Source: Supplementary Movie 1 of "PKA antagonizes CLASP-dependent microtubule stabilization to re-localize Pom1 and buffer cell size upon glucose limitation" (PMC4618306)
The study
The authors ask how rod-shaped Schizosaccharomyces pombe cells respond to limited glucose, looking at the polarity and cell-size kinase Pom1, at microtubules, and at the role of PKA (Pka1) signalling.

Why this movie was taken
It is the long-term, wild-type record of microtubules in low glucose; a companion movie shows pka1Δ cells treated the same way. Living wild-type cells express GFP-Atb2 (GFP-tagged tubulin, which labels microtubules), shown in greyscale in a single panel. Cells were grown in 2% glucose and then shifted to 0.03% glucose in a microfluidic chamber. Each frame is a maximum projection of deconvolved widefield fluorescence images (0.8 µm interval), taken every hour for 40 h (41 frames). The number at top left is time in hours, 0 to 40; whether frame 0 is just before or just after the medium change is not stated. Scale bar 5 µm.

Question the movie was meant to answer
What do microtubules look like in wild-type cells during prolonged incubation in 0.03% glucose, and does this change with time?

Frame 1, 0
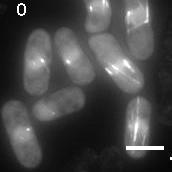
Fission yeast normally keep a few antiparallel interphase microtubule bundles along the long axis. Minus ends overlap near the nucleus, while dynamic plus ends grow to the cell tips, shrink and regrow. Known from other work, these bundles push on the nucleus and centre it (PMC8015250) and deliver Tea1 and Tea4 to the tips, where they help recruit Pom1, the kinase that couples polarity to cell size. The experiment asks what happens to this array when glucose falls to 0.03% and stays there for 40 h, with PKA signalling a candidate regulator.

At clock 0 the array differs sharply between cells. The cell beside the scale bar keeps long GFP-Atb2 bundles running toward its tips. Its diagonal neighbour has short, thick bundles clustered on one side of mid-cell, with one thin microtubule reaching toward a tip, and the two cells at the top edge carry thick bundles around the nucleus. The four cells on the left have almost no cytoplasmic bundles: tubulin is diffuse, enriched over the probable nucleus, with a small focus beside it. At about 7–10 µm these cells are too short to be typical mitotic cells, so the focus is probably a microtubule remnant at the spindle pole body rather than an early spindle. Depolymerisation from the medium change or handling could explain this, but one frame cannot tell.

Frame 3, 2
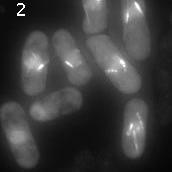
The array is drawing back toward the nucleus in the cells that began with most polymer, while other cells still add microtubules and two have lost theirs altogether. In the cell beside the scale bar, tip-reaching bundles have given way to shorter, kinked ones around mid-cell, after one thin microtubule still approached a tip at hour 1. Its diagonal neighbour also keeps only short perinuclear bundles. At the top edge, one cell has thick bundles beside the nucleus and the other has a thin microtubule running along its side toward the visible tip. The arrangement differs every hour, so microtubules are still being remodelled, although hourly frames cannot show growth or shrinkage directly.

The two lower-left cells lost their foci by hour 1 and show only diffuse, nucleus-enriched tubulin, which fits a remnant that depolymerised. In the two upper-left cells that reading weakens: their foci are now bars of about 1 µm, one cell had extended a thin microtubule at hour 1, and the other now has fainter microtubules over its nucleus as well. They can evidently still polymerise tubulin. The bars are probably short perinuclear bundles, though a short spindle is not excluded.

No cell has visibly elongated or divided, suggesting that growth is already limited, perhaps by low glucose.

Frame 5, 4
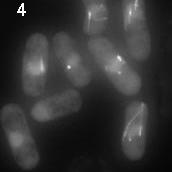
Microtubules here are still turning over, and the retreat toward the nucleus is reversible. In the cell beside the scale bar, the array collapsed to a few perinuclear GFP-Atb2 dots and stubs at hour 3. By hour 4, a long, thin microtubule or bundle runs from beside the nucleus to one tip. This cell clearly retains polymerisable tubulin and plus-end growth, so 0.03% glucose has not yet shut assembly down. The top-edge cells agree: the right-hand one has a thin microtubule running along its side beyond the nucleus at hour 3, and its neighbour has several thin microtubules at hour 4.

The upper-left pair diverges. One cell had several thin perinuclear microtubules at hour 3 and now has a single bundle alongside the nucleus. In its neighbour the bar shortened to a dot by hour 3 and has stayed so, with no sign of nuclear division, which argues against a spindle and fits a bundle depolymerising to a compact remnant, probably at the spindle pole body. The diagonal cell still rearranges short perinuclear bundles.

The two lower-left cells remain without visible microtubules, and no cell has visibly grown or divided.

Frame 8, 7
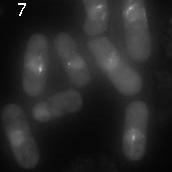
Disassembly is now outpacing growth in most cells, leaving the surviving microtubules short and close to the nucleus, although both top-edge cells can still build new ones. The cell beside the scale bar loses its tip-reaching microtubule by hour 5, keeps short perinuclear bundles through hour 6, and has mainly one stub over the nucleus by hour 7. Its diagonal neighbour goes from dots to a faint bar to almost no distinct GFP-Atb2 polymer. This would fit frequent catastrophe with too little rescue, perhaps through reduced CLASP activity, which the movie cannot test.

The upper-left cell's bundle shortens to a bright focus with little polymer attached. Its neighbour's dot becomes a faint bar at hour 5 and a brighter one at hour 6, then breaks down to specks at hour 7, so the remnant still exchanges subunits. At the top edge, the left-hand cell loses distinct bundles at hours 5–6 and has short ones again at hour 7. The right-hand cell keeps perinuclear bundles throughout and at hour 6 adds a straight microtubule of about 2 µm beside the nuclear region, showing that assembly competence persists. Bleaching could dim the signal but not redistribute it this way.

No cell visibly grows or divides.

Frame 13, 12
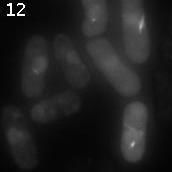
The population is splitting: most cells approach complete loss of polymer, while two keep rebuilding short bundles. The cell beside the scale bar reforms several short bundles around its nucleus at hour 8, drops to stubs, rebuilds by hour 11, then keeps mainly one short bar. At the top edge, the right-hand cell sends a bundle along its side at hour 8, carries two thick bundles flanking the nucleus at hour 10, a single dot at hour 11 and one thick bar at hour 12. This is probably bundle consolidation, though an early spindle is possible. Its neighbour falls to a dot.

The diagonal cell has no clear microtubules from hour 10. The upper-left cell's dimming remnant stays at the nuclear edge, fitting a perinuclear or spindle-pole-body origin; the next cell's disappears by hour 10, and its nucleus-like region then drifts about 1 µm, perhaps reflecting lost centring.

Diffuse GFP-Atb2 fades in the left-hand cells but not beside the scale bar, so tubulin supply may differ, although bleaching contributes. No cell visibly grows or divides.

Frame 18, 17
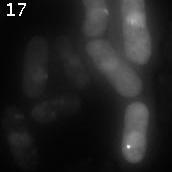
Bundle building is now nearly over, and what polymer survives is compact and lies at or near the nucleus. In the cell beside the scale bar, the short GFP-Atb2 bar shrinks to a dot by hour 15 that persists at the nuclear edge through hour 17, probably long-lived polymer at the spindle pole body. In the top right-hand cell, the thick bar shortens to a focus by hours 14–15, then becomes a weak patch over a brighter nuclear region. It never elongates or separates chromatin-sized masses, so the early spindle I allowed for is unlikely. Its neighbour shows no polymer at hour 13, but a dot appears at hour 14 and is a short bar from hour 15 to hour 17, so some assembly persists there unless the polymer was briefly out of view.

Soluble GFP-Atb2 rises in all the right-hand cells, by roughly 15–50% since hour 12. The diagonal cell, which has had no clear polymer since hour 10, rises too, so tubulin released from polymer cannot be the whole explanation; new synthesis or a focus change could contribute.

In the upper-left cell, the nuclear region shifts about 1 µm by hour 13 and its remnant moves with it, supporting attachment to the nucleus; the remnant is nearly gone by hour 17. The left-hand cells keep fading, so uniform bleaching alone cannot explain that loss. No cell visibly grows or divides.

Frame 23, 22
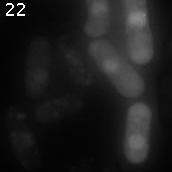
The last visible polymer is disappearing, leaving GFP-Atb2 at hour 22 essentially soluble in every cell except for one tiny dot. Loss comes after a final flicker of assembly: at hour 18 the remnants in the cell beside the scale bar and in the top right-hand cell are both short bars, so some subunits could probably still be added. The first shrinks back to a dot by hour 19, fades through hour 21 and is gone at hour 22; the second shortens to a focus that sits at different places on the nuclear region and survives at hour 22 only as a faint dot on its edge. The neighbouring top cell's bar shortens to a dot at hours 19–20 and is lost by hour 21, and a dot shows beside the nuclear region of the upper-left cell at hour 19. The remnants were therefore long-lived but not permanent.

Diffuse GFP-Atb2 stays clear in the right-hand cells, although it declines after about hour 18, so complete tubulin loss cannot explain their missing microtubules; failed nucleation or stabilisation probably can. The signal is concentrated over the probable nucleus, most distinctly in the diagonal cell, perhaps because free tubulin enters it. No cell visibly grows or divides.

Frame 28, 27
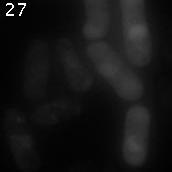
Wild-type cells now hold a microtubule-free state: after the last faint dot at hour 22, no GFP-Atb2 bundle, bar or dot appears at the nucleus in any hourly frame from 23 to 27, unlike the earlier cycles of loss and rebuilding. This suggests assembly is blocked, although brief regrowth between frames could be missed.

Without the array, nuclear position seems to become loose. In the top right-hand cell, the tubulin-enriched, probably nuclear region moves roughly 1.5 µm toward the lower tip, mostly after hour 24. In its neighbour, the enriched region moves abruptly to the lower end between hours 24 and 25. This would fit lost microtubule centring, but without a nuclear marker a redistribution of soluble tubulin or a focus change is possible.

Soluble GFP-Atb2 now fades in the right-hand cells too, and its nuclear enrichment almost disappears in the diagonal cell. Bleaching, defocus or falling tubulin levels could contribute. The lower-left cell's faint, stationary specks lie away from its nuclear region and are probably not microtubules.

No cell visibly grows or divides.

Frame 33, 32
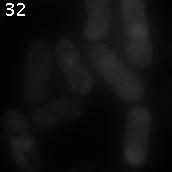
Wild-type cells remain in the microtubule-free state. No GFP-Atb2 bundle, bar or distinct perinuclear focus returns in any hourly frame through hour 32, about ten hours after the last polymer was seen, which points to a sustained block to assembly rather than a long pause between bursts, although very brief regrowth could escape hourly sampling.

The probable nucleus moves in more than one cell. In the scale-bar cell, the enriched region shifts about 1.2 µm toward the lower tip between hours 27 and 29 and then stays there. In the diagonal cell, the enrichment is barely visible at hour 29, reappears at hours 30–32, and lies somewhat nearer the upper tip. Both are compatible with a poorly centred nucleus, although redistribution of soluble tubulin is not excluded. The top right-hand cell's region now stays put, so its earlier movement was not continuous.

The soluble pool keeps dimming in the right-hand cells, while the already faint left-hand cells hold level or brighten slightly. Bleaching plus low tubulin synthesis could drain the brighter cells, with the others probably near their autofluorescence floor. In the second upper-left cell, the mottled signal surrounds a dark spot near the lower end by hours 31–32, perhaps a vacuole excluding cytoplasm. No cell visibly grows or divides.

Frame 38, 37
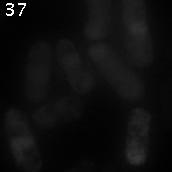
Wild-type cells remain without visible microtubules through hour 37, but the state is no longer uniformly quiet: the cell beside the scale bar changes abruptly. Smooth and slowly dimming through hour 36, by hour 37 it is about a tenth narrower, slightly shorter, roughly a quarter brighter and mottled with dark patches. The patches are probably vacuoles or other organelles excluding soluble GFP-Atb2. Shrinkage with a brighter interior fits water loss and cytoplasmic condensation, perhaps a collapse of turgor in a dying cell, although no viability marker tests this. Refocusing could sharpen texture, but its neighbours do not change in step. The bright specks are not filamentous, so this is not microtubule regrowth.

In the diagonal cell, the faint enriched region moves from near mid-cell at hour 32 to close to the upper tip by about hour 34, a shift of roughly 1.5 µm, and stays there, compatible with a displaced nucleus or redistributed tubulin. The lower-left cell brightens gradually in mid-cell, again without polymer, perhaps from rising autofluorescence. The top right-hand cell's enriched region stays almost in place while dimming. No cell visibly grows or divides.

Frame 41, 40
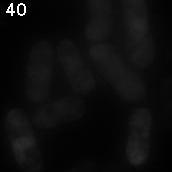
Wild-type cells end the 40 h without visible microtubules: no GFP-Atb2 bundle, bar or perinuclear focus has been seen in any hourly frame after hour 22. The array therefore went from fluctuating assembly, through short perinuclear remnants, to a lasting absence of visible polymer.

The cell beside the scale bar dims by about a fifth from hour 37 to hour 40, but it stays narrowed and its interior remains mottled, so its abrupt change has not reversed. With no further shrinkage or emptying, it looks less like progressive collapse than I suggested. The lower-left cell's mid-cell patch persists in place, still without filaments. The diagonal cell's enriched region stays near its upper tip. The top right-hand cell's enriched region fades further and seems to sit about half a micrometre nearer mid-cell than at hour 35, although it is too dim to be sure.

No cell has visibly grown or divided. If PKA signalling opposes microtubule stabilisation, pka1Δ cells should retain bundles longer; this movie alone cannot test that. Without glucose re-addition or a viability marker, it also cannot distinguish reversible quiescence from decline, and bleaching may hide faint polymer.

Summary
Fission yeast interphase microtubules normally span the cell, centring the nucleus and carrying polarity factors that help position Pom1. In 0.03% glucose this array is gradually lost. At clock 0 the cells already differ: some hold long or thick GFP-Atb2 bundles, while the four left-hand cells have little more than foci. Until about hour 4 some arrays fluctuate, and the scale-bar cell collapses its array to stubs, then regrows one microtubule to a tip. From hours 5 to 12 disassembly outpaces growth and the polymer left is short and perinuclear, though the scale-bar cell and the top-edge cells still rebuild bundles. By hour 17 only compact remnants and short bars are left; after brief reassembly at hour 18, a last faint dot is seen at hour 22 and no distinct polymer from hour 23 on. Soluble tubulin outlasts polymer in the right-hand cells, so failed nucleation or stabilisation probably contributes. No cell visibly grows or divides, consistent with limited growth, although no control cells are shown in this movie. In other work, low glucose brings more Pom1 clusters to the cell sides (PMC6524964), which losing tip delivery could help explain.

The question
In wild-type cells, microtubules change greatly with time in 0.03% glucose: long or bundled arrays in some cells (hour 0) become short perinuclear bundles and stubs (hour 7), then compact remnants (hour 17), then no visible polymer from hour 23 (hours 32 and 40). Lasting stabilised bundles do not form, unlike the very stable microtubule structures reported in fission yeast that have stopped proliferating (PMC10963028), and the timing varies between cells. The movie answers the descriptive question clearly up to about hour 22 and partly afterwards, because dimming could hide faint microtubules. In the companion movie, pka1Δ cells treated the same way keep many long bundles until about hour 20, lose most by hours 22–25, and retain a few short filaments past hour 30. This fits Pka1 promoting the early loss and makes imaging or chamber stress alone a less likely cause, though not an excluded one across genotypes. Both movies show only a few cells and neither includes a 2% glucose control. Hourly frames cannot measure dynamics.

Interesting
1. Diffuse GFP-Atb2 concentrates over the probable nucleus, even in cells that have lost their bundles (hours 7 and 17). Free tubulin may enter the nucleus, perhaps limiting cytoplasmic assembly; in other work, tubulins carry nuclear export signals used by the Exportin 1/CRM1 pathway (PMC6451007), so weaker export is one possible cause. The enrichment is clear but its location and function are uncertain. Co-imaging a nuclear-envelope marker, and blocking nuclear export, would test this.

2. The left-hand cells begin with little polymer and lose most of their soluble signal by hour 17, while the right-hand cells stay bright and even brighten between hours 12 and 18, including one without polymer. Cell age, cell-cycle stage or prior metabolic state could set tubulin supply and resistance to starvation. The difference is clear, but its cause is not, and focus could contribute. Lineage tracking, tubulin immunoblots and a constitutive fluorescent reference would help.

3. After polymer loss, the probable nuclear region moves off centre by 1–1.5 µm in the top right-hand cell (hours 22–27), the scale-bar cell (hours 27–29) and the diagonal cell (hours 30–34), fitting lost centring. In other work, accurate centring needs microtubules, yet the nucleus can still move along actin cables toward growing tips without them (PMC8015250). My confidence is moderate, because the enrichment is dim and only probably nuclear. A nuclear marker, with microtubules depolymerised by MBC in 2% glucose, would separate lost centring from starvation-driven changes such as vacuole enlargement; returning glucose would show whether position and microtubules recover.

